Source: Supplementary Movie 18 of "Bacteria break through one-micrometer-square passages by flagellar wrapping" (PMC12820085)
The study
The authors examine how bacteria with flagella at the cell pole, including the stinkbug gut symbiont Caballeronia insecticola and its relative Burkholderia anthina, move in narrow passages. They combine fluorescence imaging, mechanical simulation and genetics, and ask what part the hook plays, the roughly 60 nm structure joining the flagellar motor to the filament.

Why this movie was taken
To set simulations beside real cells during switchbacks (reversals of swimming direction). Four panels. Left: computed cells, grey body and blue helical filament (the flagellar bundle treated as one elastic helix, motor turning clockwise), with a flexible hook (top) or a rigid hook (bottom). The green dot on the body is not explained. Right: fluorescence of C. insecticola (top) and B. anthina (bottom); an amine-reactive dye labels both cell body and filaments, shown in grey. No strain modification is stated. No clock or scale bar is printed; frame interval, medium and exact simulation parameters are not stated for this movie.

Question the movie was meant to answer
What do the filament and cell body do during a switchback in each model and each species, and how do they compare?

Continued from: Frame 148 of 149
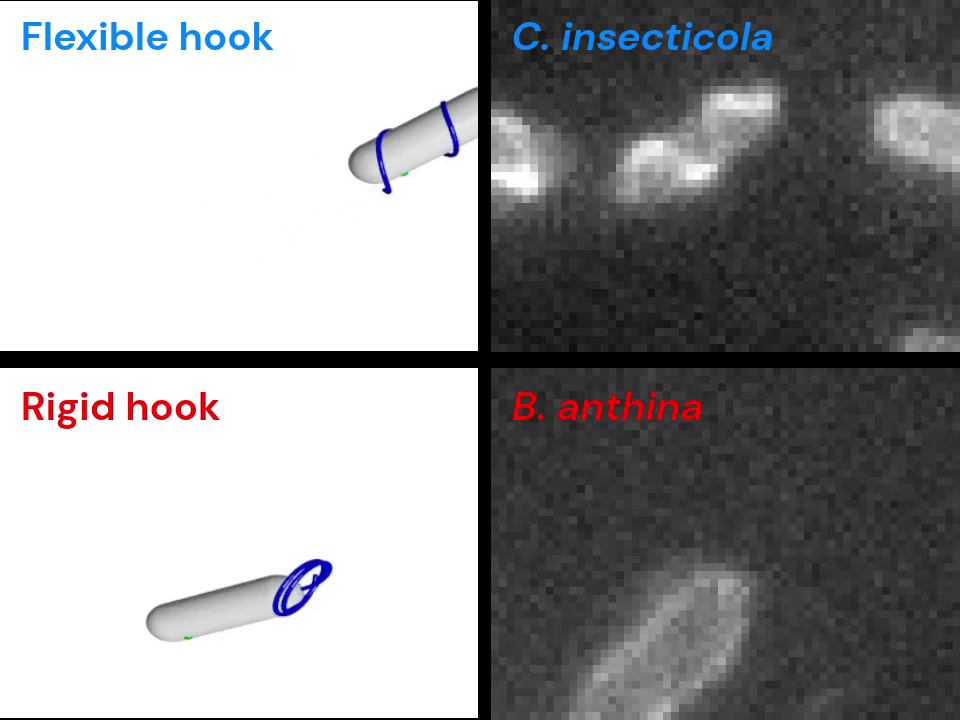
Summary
A polar motor turns a helical flagellar bundle through the hook, and the body counter-rotates; after motor reversal, the filament's arrangement determines whether torque becomes thrust. At frame 1, all filaments stand off the pole. By frames 9–12, the *C. insecticola* bundle bends sharply at its base, and by about frame 20 it is fully drawn in. It has very probably begun wrapping by frame 33, covers about three quarters of the body by frame 60 and reaches the far pole by about frame 84. Its bands run from the flagellated pole to the opposite end and recur about every 11 frames. Both real cells also appear in the paper's Movie S9, recorded every 5 ms; here three movie frames hold two camera frames, so the movie covers about 0.5 s and the bands recur about 29 times per second.

The flexible-hook model folds base-first by frame 33, wraps by frame 60, and then advances flagellated pole first by about one body length. With a rigid hook, the filament collapses by frame 33 into a compact coil that sweeps beside the pole to frame 148, while the body barely advances. The *B. anthina* filament drops onto its pole by about frame 21 and later shows only a nub; no bands cross its body, which pivots from about 12 to 40 degrees but hardly progresses. No wrap comes undone.

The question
The movie answers this partly. In the flexible-hook model the filament folds over the pole and wraps (frames 33–60), and the body moves steadily flagellated pole first (frames 60–148). In the rigid-hook model it stacks beside the pole and the body wobbles. These panels match Movies S15 and S17, which differ in hook stiffness and also in the filament's twist-to-bend ratio (0.75 and 0.50). With the stiff hook but a ratio of 0.75 (Movie S16), the model wraps incompletely around the front of the body, so the polar ring cannot be credited to the hook alone. *C. insecticola* matches the flexible model in filament behaviour (frames 33, 60, 117). It advances about 1.5 µm, a little under half its length, along its own axis and flagellated pole first (frames 46–148, roughly 4 µm/s), while neighbours move differently, so thrust from the wrap is likely. *B. anthina* matches the rigid model in lacking a wrap and progress, and paired spots at its pole (frames 21–37) fit a compact loop, but its filament is too dim to confirm this, and contact with a neighbour may hold it back. Neither motor direction nor hook stiffness is measured in the cells, so the movie shows resemblance, not cause.

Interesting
1. *B. anthina* is wider than *C. insecticola*: about 1.7 against 1.1 µm, blur included, if the Movie S9 panels share one scale. A thick body could itself hinder wrapping, independently of the hook. I am fairly confident of the difference, not of its effect. Wider bodies could be simulated with one hook stiffness; hook genes could also be swapped between species.

2. Wrapping proceeds from the base in both *C. insecticola* and the flexible model, as also reported for *P. putida*, where unwrapping too starts at the proximal end [PMC5711944]. This suggests buckling at or near the hook triggers the wrap. One difference remains: the real bundle is drawn in almost whole before its turns spread along the body, while the model's outer helix still projects as the base folds. I am fairly confident of the order, but not of which part bends. Separate hook and filament labels, or hook-stiffness mutants, could test this.

3. The *C. insecticola* wrap moves the cell only about 0.15 µm per band period, roughly a tenth of the band spacing, so it slips rather than screwing through a solid. Slow swimming fits known wrapped modes [PMC9021275]; in a narrow passage, the nearby wall might reduce the slip. Confidence is low. Tracking isolated wrapped cells in open fluid and narrow channels would measure advance per turn.

